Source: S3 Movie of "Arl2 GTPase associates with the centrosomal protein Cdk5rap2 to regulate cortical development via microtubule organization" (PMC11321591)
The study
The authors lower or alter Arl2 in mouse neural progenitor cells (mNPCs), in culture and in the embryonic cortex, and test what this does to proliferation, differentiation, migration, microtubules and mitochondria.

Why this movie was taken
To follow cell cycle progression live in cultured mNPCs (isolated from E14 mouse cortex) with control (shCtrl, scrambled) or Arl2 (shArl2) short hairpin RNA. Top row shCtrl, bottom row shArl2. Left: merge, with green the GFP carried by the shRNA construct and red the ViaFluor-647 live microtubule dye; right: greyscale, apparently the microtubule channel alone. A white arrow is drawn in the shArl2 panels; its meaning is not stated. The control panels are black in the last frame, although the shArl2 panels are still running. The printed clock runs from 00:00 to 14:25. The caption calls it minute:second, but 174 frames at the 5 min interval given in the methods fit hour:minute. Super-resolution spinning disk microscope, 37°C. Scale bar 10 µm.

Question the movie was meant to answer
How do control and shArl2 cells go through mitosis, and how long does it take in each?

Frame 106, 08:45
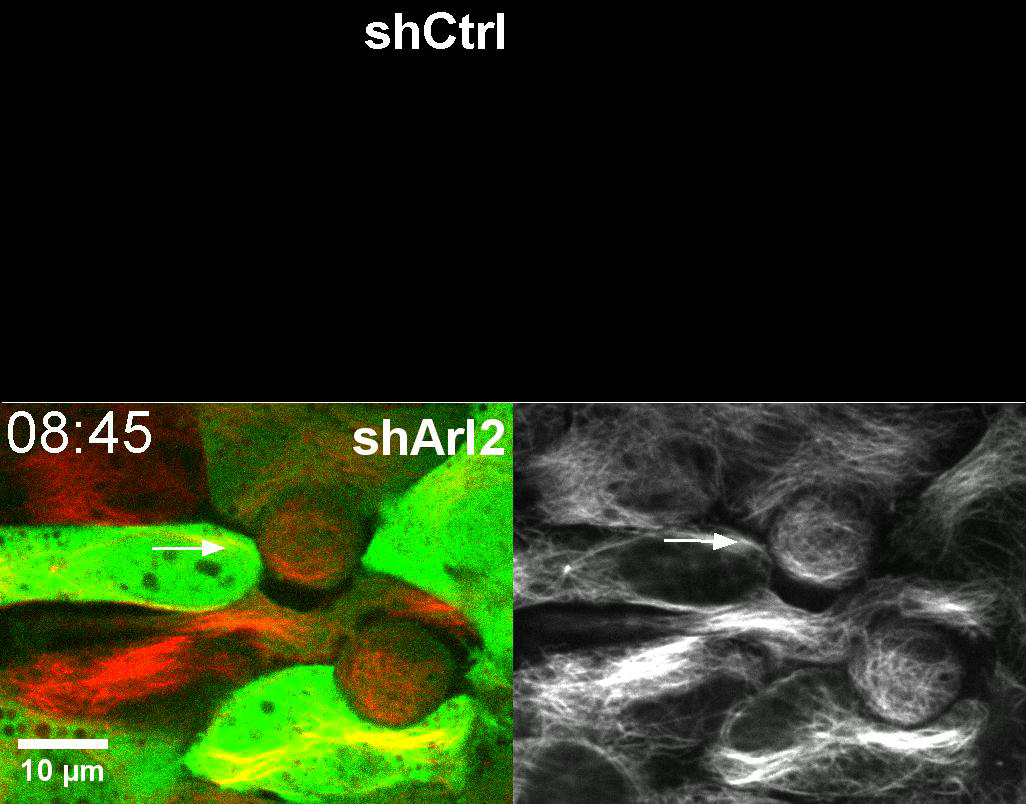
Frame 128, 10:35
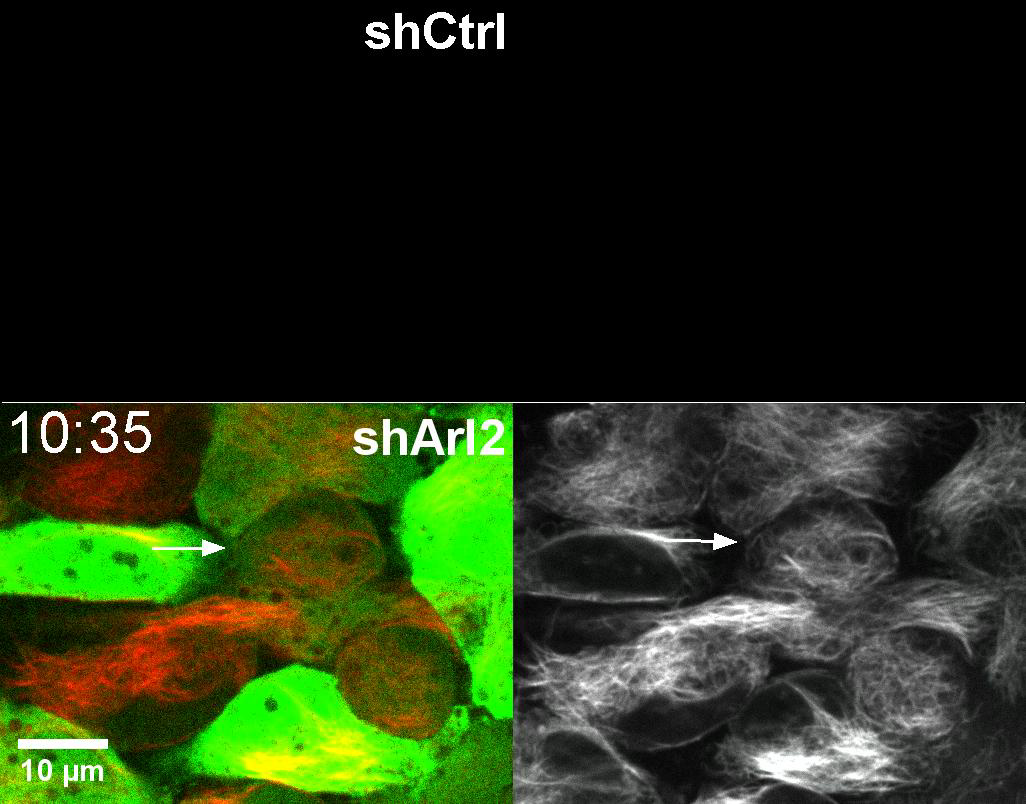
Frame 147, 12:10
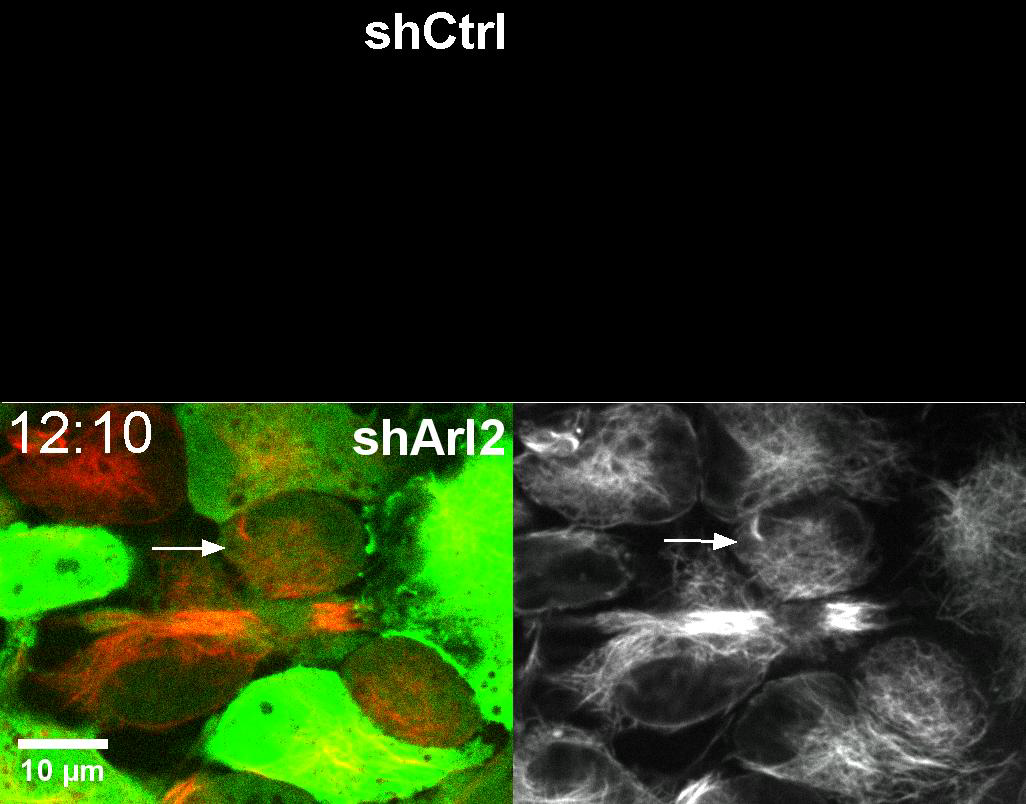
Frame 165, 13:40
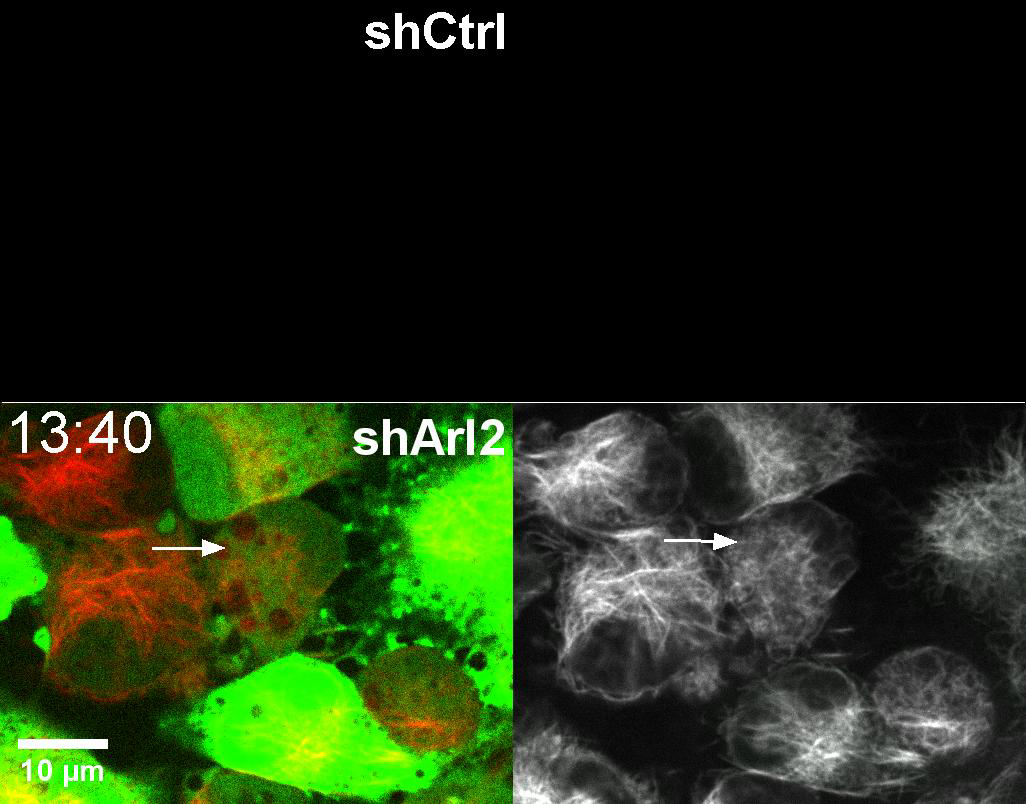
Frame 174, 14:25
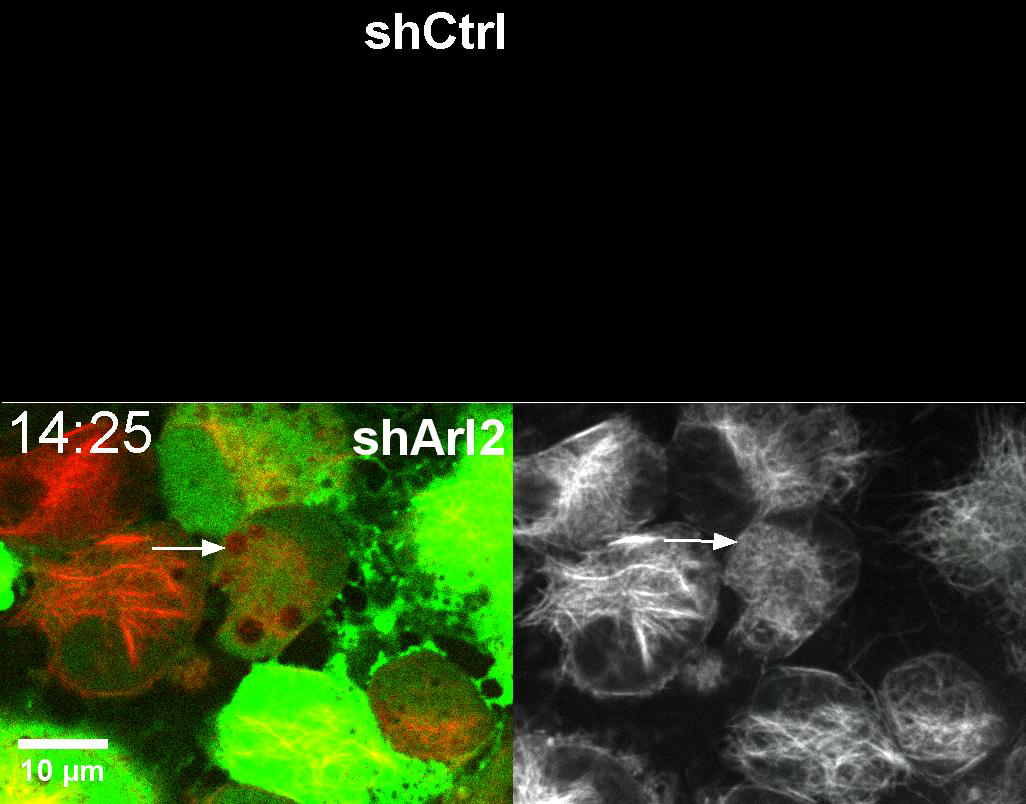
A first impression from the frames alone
Vacuole-like bodies appear in the arrowed cell just after the adjacent process collapses and as the cell fills its place. Seen: the weakly GFP-positive process below the arrowed cell is present at 12:10 and a compact mass by 12:20. The arrowed cell extends into that space by 12:45, when round GFP-excluding bodies are visible, and these look larger and fewer later. Inference: the cell may be engulfing debris, making macropinosomes, or reabsorbing a process that was its own, which would supply membrane and explain the growth. The notes report the vacuoles and the collapse but do not link them. Similar small dark bodies in other late cells make general stress a serious alternative.

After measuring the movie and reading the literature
Vacuole-like bodies appear as a neighbouring process retracts
In one Arl2-knockdown neural progenitor, round bodies up to about 3 micrometres wide that exclude the green label appear within 5–35 minutes of the single retraction of an adjoining process, but they arise on both sides of the cell, smaller ones occur in other cells hours earlier, and what they contain is not known.

This rests on one cell and one retraction. The tests that would show cause are missing: no endocytic, lysosomal or membrane label, no 3D, no repeat, and a control half that ends after 3 h.

The arrowed knockdown cell had been round for hours and was spreading again when a weakly GFP-positive process beneath it broke and recoiled left at 12:10–12:20 (frames 147–149). The first reader saw round GFP-excluding bodies afterwards and asked whether the cell had eaten or reabsorbed the process.

The bodies are real. A detector that finds nothing in shuffled noise gives 0–2 per frame before frame 148, 4–6 by 152–156 and 4–8 later, up to about 3 µm. Three details change. The first and largest body starts at the upper-left pole, 8–9 µm from the process; only the second lies beside it. They begin during the collapse, before the cell fills the space. They do not become fewer.

Their contents are unclear. Their GFP is close to that of extracellular gaps, a median 0.12 of cytoplasm after subtraction, but their far-red microtubule dye is 0.72, with red above green in 33 of 33 readings from a few bodies. This counts against plain trapped medium. Dye gathered in endolysosomes fits; so might engulfed microtubule-bearing fragments whose GFP was quenched. Against engulfment, the process was brighter in GFP than the cell, no bright inclusion is seen even at the start, the remnant stays outside until at least frame 164, and the far-pole body has the same contents. The cell's GFP shows no step when the process goes, so reabsorption has little support.

Ordinary influences remain. GFP-dark, mostly smaller bodies occur hours earlier in both GFP cells scored, and a neighbour in the Arl2-T30N panel of S4 is vacuolated from the first frame. The arrowed cell's section also changes at frames 144–149, and a GFP-poor body was already visible at 128–134. Against a general field-wide effect, the lower-right round cell stays nearly free of large bodies; more distant cells were too bright or too dim to count.

The best reading is endocytic or endolysosomal vacuoles forming or entering view in a re-spreading cell, coincident with the retraction (inferred, about 50%). A mechanical trigger (18%), a plane effect (13%) and engulfment (12%) stay open. The paper's text does not mention vacuoles; Fig 4A ends earlier. Macropinosome-derived vacuolation is well known, and vacuoles tied to altered attachment are too. Only the timing in this one cell is new.

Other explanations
1. Causal link by shape or tension change: collapse and re-spreading drive fluid uptake or seal fluid-filled clefts. About 18%. For: timing; second body at the merging border; dark pockets of about 1–2 µm in the cell-process cleft at 139–145. Against: first and largest body at the far pole; dye-positive lumens do not look like freshly trapped medium; 1 event.

2. Optical-plane effect as the whole explanation: about 13%, probably a contributor. For: nucleus-like zone enters the plane at 144–149; gradual deepening; GFP-poor body at 128–134. Against: 4–8 bodies persist for over 100 min and change position.

3. Engulfment of process debris: about 12%. For: place and time of the lower body; bright residue disappears at 164–166; lumens carry far-red dye, as microtubule-bearing cargo would, and acid could quench its GFP (quenching is established knowledge). Against: process GFP was 101–109 against 75–81 in the cell (frames 134–147, excluding 99 at 138–142), yet no GFP-bright inclusion is seen even at the start; residue stays outside to at least 164; the far-pole body has the same content pattern.

4. The process was the cell's own and was reabsorbed: about 5%. For: no clear border at 149–153; lower-pole GFP slightly above core then (90–101 against 87–91). Against: the process was about 25–37% brighter than the cell at 120–146; no step in core GFP. One plane cannot settle ownership.

The remainder (about 2%) is other.

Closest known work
Nearest opened: PMC4329815, review of macropinocytosis-linked vacuolation (methuosis). Same: phase-lucent vacuoles from macropinosomes that coalesce; in MIPP-treated glioblastoma, macropinosomes enter 13–80 min after the compound. Differs: Ras or drug triggers, tracer proof, massive vacuolation; no process retraction.

PMC11542918 (opened): detached epithelial cells with disrupted actin make macropinocytosis-like vacuoles that enlarge and fuse, and lose them on re-adhesion. Differs: needs suspension and actin disruption (nocodazole had no effect); here the cell is re-spreading, which would predict loss rather than gain.

PMC3924242 (abstract only): raised membrane tension in mitosis inhibits clathrin endocytosis. PMC11390485 (abstract only): stem cells clear dead neighbours; bears on rival 3 only.

No returned paper links Arl2 to such vacuoles. What is left as new is only the timing beside one process retraction in one progenitor.

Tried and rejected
- My first reading, plain extracellular fluid in the lumens, was tested and narrowed: GFP fits, the far-red signal does not.
- Distant time-matched cells as controls failed: the lower GFP cell is saturated (median 251–253) and the left red cell is too dim in GFP (42–52), so their counts, 1–5 and 1–4 with no clear rise after 148, are not informative.
- Earlier frames of the arrowed cell (114–134, ellipse mask): 0–3 hits, several at the mask edge (y about 497), plus the body near (345,550).
- The automatic lumen list in a check included some extracellular gaps at the mask edge (red about 15), so interior bodies were re-measured by coordinate.
- Looser blob threshold: 5–18 hits per frame including edges and noise; discarded.
- The frame-174 gap reading in a check (83) landed on cell material; the automatic darkest gap there is 23.
- GFP step as sign of absorbing the process: none.
- Repeats or splices: none found at frames 101–174.
- S5 and the files listed as S6 and S7 are unsuitable; S6 and S7 files look swapped.

